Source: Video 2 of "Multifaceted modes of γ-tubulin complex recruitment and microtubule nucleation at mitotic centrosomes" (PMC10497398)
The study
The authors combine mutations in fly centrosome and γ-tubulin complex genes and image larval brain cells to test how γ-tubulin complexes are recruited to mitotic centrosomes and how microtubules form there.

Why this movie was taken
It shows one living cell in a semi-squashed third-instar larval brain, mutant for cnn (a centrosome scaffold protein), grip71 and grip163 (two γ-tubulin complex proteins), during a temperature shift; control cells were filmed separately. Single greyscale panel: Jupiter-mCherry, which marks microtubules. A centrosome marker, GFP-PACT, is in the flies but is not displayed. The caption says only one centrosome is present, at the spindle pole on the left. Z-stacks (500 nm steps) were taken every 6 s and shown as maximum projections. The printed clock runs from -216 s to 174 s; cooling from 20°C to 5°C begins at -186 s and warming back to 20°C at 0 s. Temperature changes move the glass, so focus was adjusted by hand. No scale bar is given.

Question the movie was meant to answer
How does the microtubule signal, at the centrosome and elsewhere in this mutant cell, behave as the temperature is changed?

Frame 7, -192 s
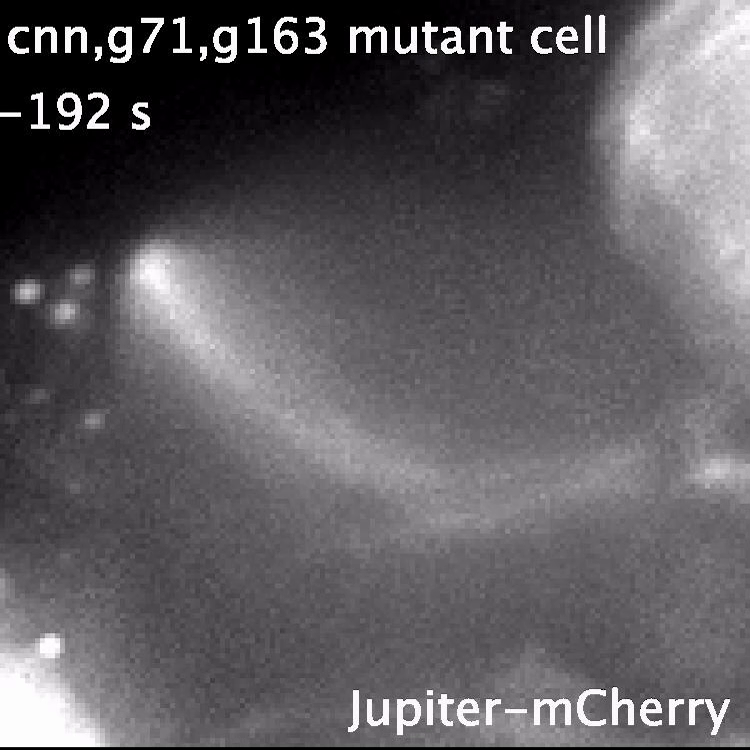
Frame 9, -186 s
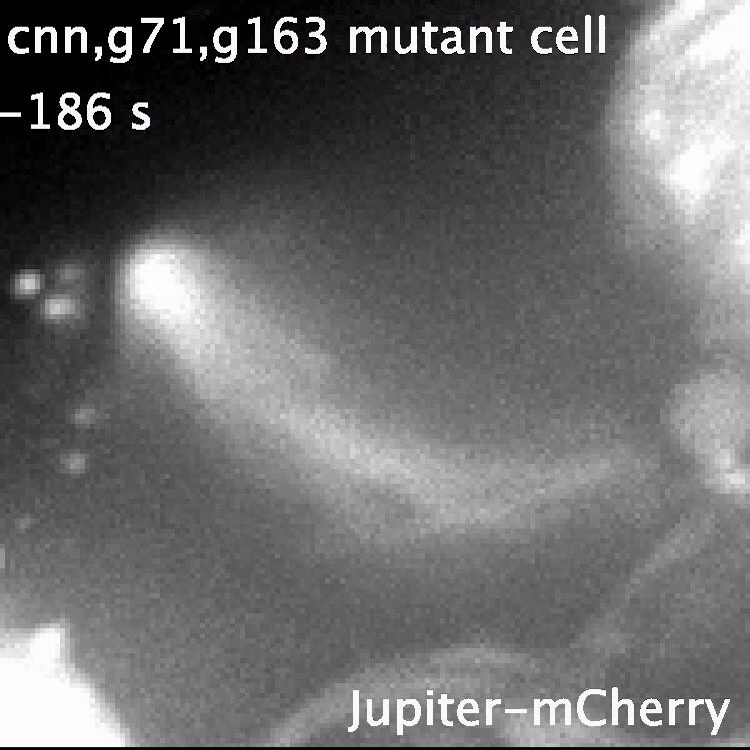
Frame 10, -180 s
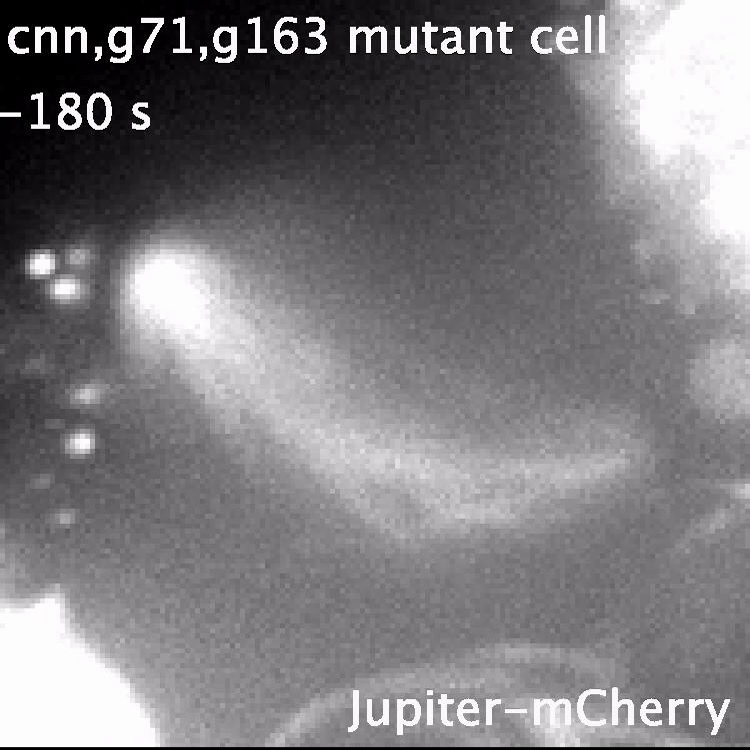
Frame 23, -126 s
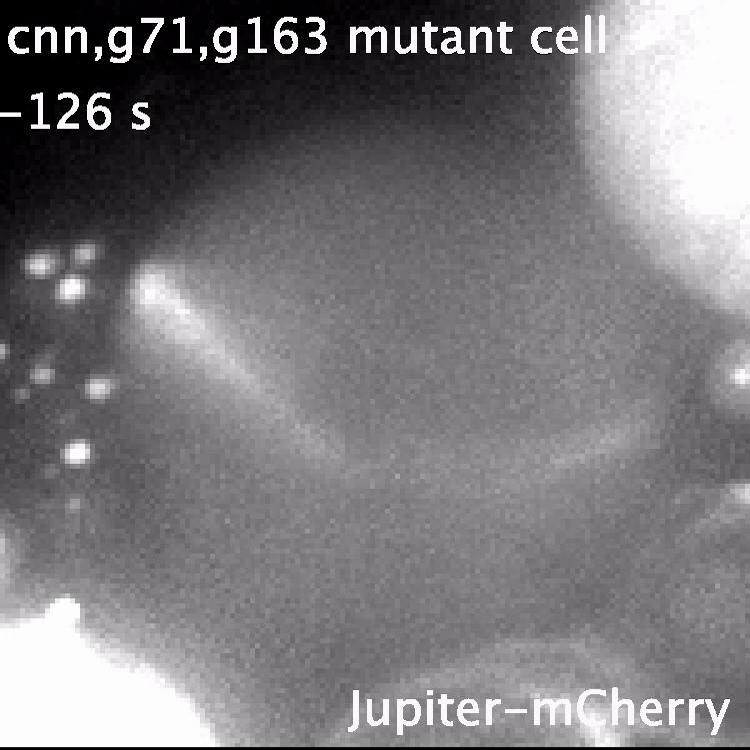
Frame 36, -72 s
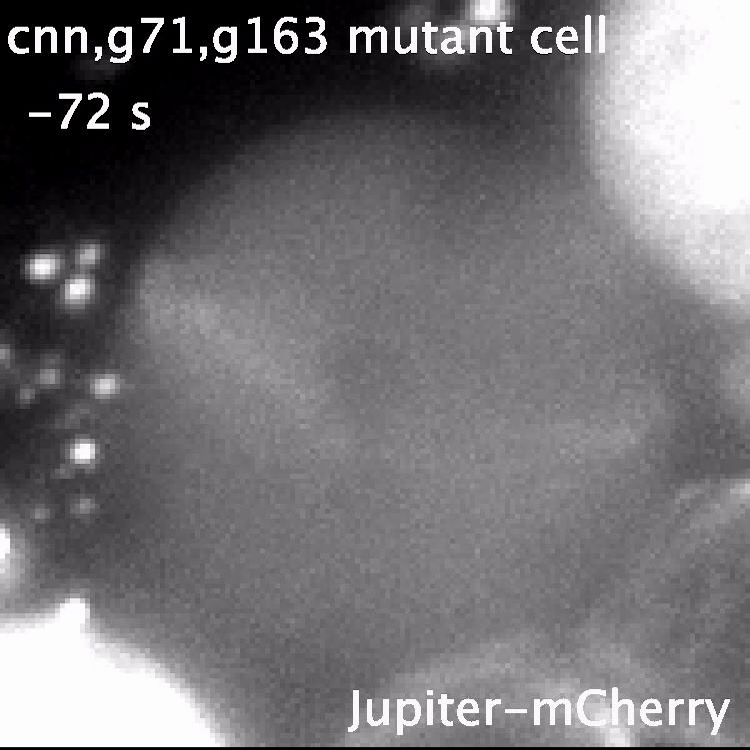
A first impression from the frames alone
Polar microtubules in the mutant cell dissolve slowly in the cold. Seen: the polar cone is still bright at -126 and -120 s, more than a minute after cooling starts, and fades into the diffuse strip only by about -72 to -54 s. The outside puncta are sharp in several of these frames, so defocus alone does not explain the timing. The earlier notes record much faster loss in the study's control cell. Inference: microtubules made with little γ-tubulin recruitment may differ in end protection, lattice, bundling or bound proteins. For example, minus ends without a ring-complex cap may be held another way, or only long-lived bundles may be present at this pole.

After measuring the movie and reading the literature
Mutant spindle pole dissolves late in the cold
In one filmed fly cell whose centrosome is expected not to gather γ-tubulin, microtubules at the spindle pole took about 78 seconds of cold to fall to half, against 12 to 24 seconds at the two poles of one filmed normal cell, a slowing the authors already measured in 10 mutant and 7 control cells.

What cannot be tested comes first. Only one mutant and one control Jupiter movie exist, temperature at the cell is not logged, and γ-tubulin recruitment is not varied alone. Mechanism is therefore outside what this movie can show.

The observation itself holds. In this one mutant cell the polar cone stays bright for over a minute of cooling. Pole signal above cytosol starts near 135 units, is 97 at -120 s, 67 at -108 s, 23 at -72 s and 4 at -48 s. It reaches half 78 s after cooling becomes visible, against 12-24 s at the two poles of the one control cell.

Checks narrow the claim. The mutant pole is clipped in the display early in cooling; clipping the control on purpose shifts its half-time to 36 s at most, so clipping can shrink the gap but not remove it. Outside puncta stay sharp. Cytosolic mCherry brightens at least as fast in the mutant, which argues against slow local cooling. Two measurements go against a simple reading. Once loss begins, it is only a little slower than control: 0.8 to 0.4 of the start takes 36 s, against 12 and 24 s, and 0.7 to 0.35 takes 24 s, against 12 and 30 s. And the mutant keeps no more signal at the end than the control does. 'Dissolves late' fits this cell better than 'dissolves slowly'.

The paper already reports the effect: mean half-lives of 44.9 s (10 mutant centrosomes) and 21.8 s (12 control centrosomes), stills of these cells in Fig. 3D,E, and the same slowing in a second genotype in Fig. 4. It concludes that such microtubules are cold-resistant. Fig. S2 shows single centrosomes overlapping between genotypes, so two movies exaggerate a twofold mean. Figs. S3 and S4 are fixed cells and add no loss rate. EB1-GFP is also lost more slowly in one mutant cell than in one control cell, with refocusing as a caveat.

The reader's mechanisms remain guesses. A human-cell preprint finds that losing γ-TuRC exposes minus ends to depolymerisation, the opposite direction. Grip71 is missing in both mutant genotypes, so lost augmin amplification could contribute. One leftover is not in the parts of the paper I read: the bundle half without a centrosome also falls late, median 78 s (48-90) against 24 and 30 s in control half-spindles. That hints at a spindle-wide cause, but it is one cell and a weak signal. The finding is real, already published, and scores low.

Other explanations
1. Clipping plus cold brightening produce the apparent delay. For: 82-90% of tip pixels clipped early; the control clipped at 60% shifts from 18 to 36 s. Against: pole/cytosol ratio still 78 against 12-18 s; mid cone also late. About 8% as whole cause; surely a contributor.
2. Slower local cooling. For: not logged. Against: cytosol brightens at least as fast in the mutant. About 5%.
3. Different spindle stage, shape or bundle mass in this one cell. For: one curved bundle, far half also slow; fit-free fall rate close to control. Against: genotype means agree across cells. About 9% as sole cause, about 30% as a contributor.
4. Changed Jupiter binding. For: no live tubulin label. Against: EB1 also slower in 1 of 1 mutant cell, with focus doubts. About 2%.
5. Focus or drift. Against: puncta stay sharp, steady fade. About 1%.
Within the genotype effect, loss of Grip71-augmin amplification cannot be separated from lost centrosomal recruitment, because Grip71 is missing in both mutant genotypes. Total loss of Cnn is not required, since CnnΔCM1 cells also slow down.

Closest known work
PMC10497398 (source, opened): same experiment, same cell in Fig. 3E, same conclusion with averages. Left over: a cooling curve for the bundle half without a centrosome, and the split into delay and rate, each in one cell.
PMC13082017 (2026 preprint, passages opened): acute γ-TuRC loss in human cells collapses preformed spindles, rescued by KIF2A depletion. Same topic, but loss destabilises; no cooling kinetics in the passages read.
PMC9323100 (passages opened): Drosophila S2 cells, regrowth after 3 h on ice, not rate of loss.
PMC9930161 (abstract only, not opened): γ-TuRC minus-end capping.
Eight searches found nothing closer than the source.

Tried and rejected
Clipping as the whole cause: the control clipped on purpose reaches 36 s at most. Focus: puncta stay sharp. Cooling lag: cytosol brightens at least as fast in the mutant. Mutant pole fits: unusable when started before -138 s, and even then the plateau is -22 units, so I no longer rely on its 40 s half-life (the mid-cone fit, 35 s, has a plateau near zero). Fixed tip disk: negative late values from dark background. My earlier wording of a fourfold slower loss is withdrawn: it is a 3 to 6.5-fold later half-fall, with a falling phase close to control. EB1 timing in V3 is approximate because focus shifts at the same frame. The late diffuse patch beside the pole was not pursued.

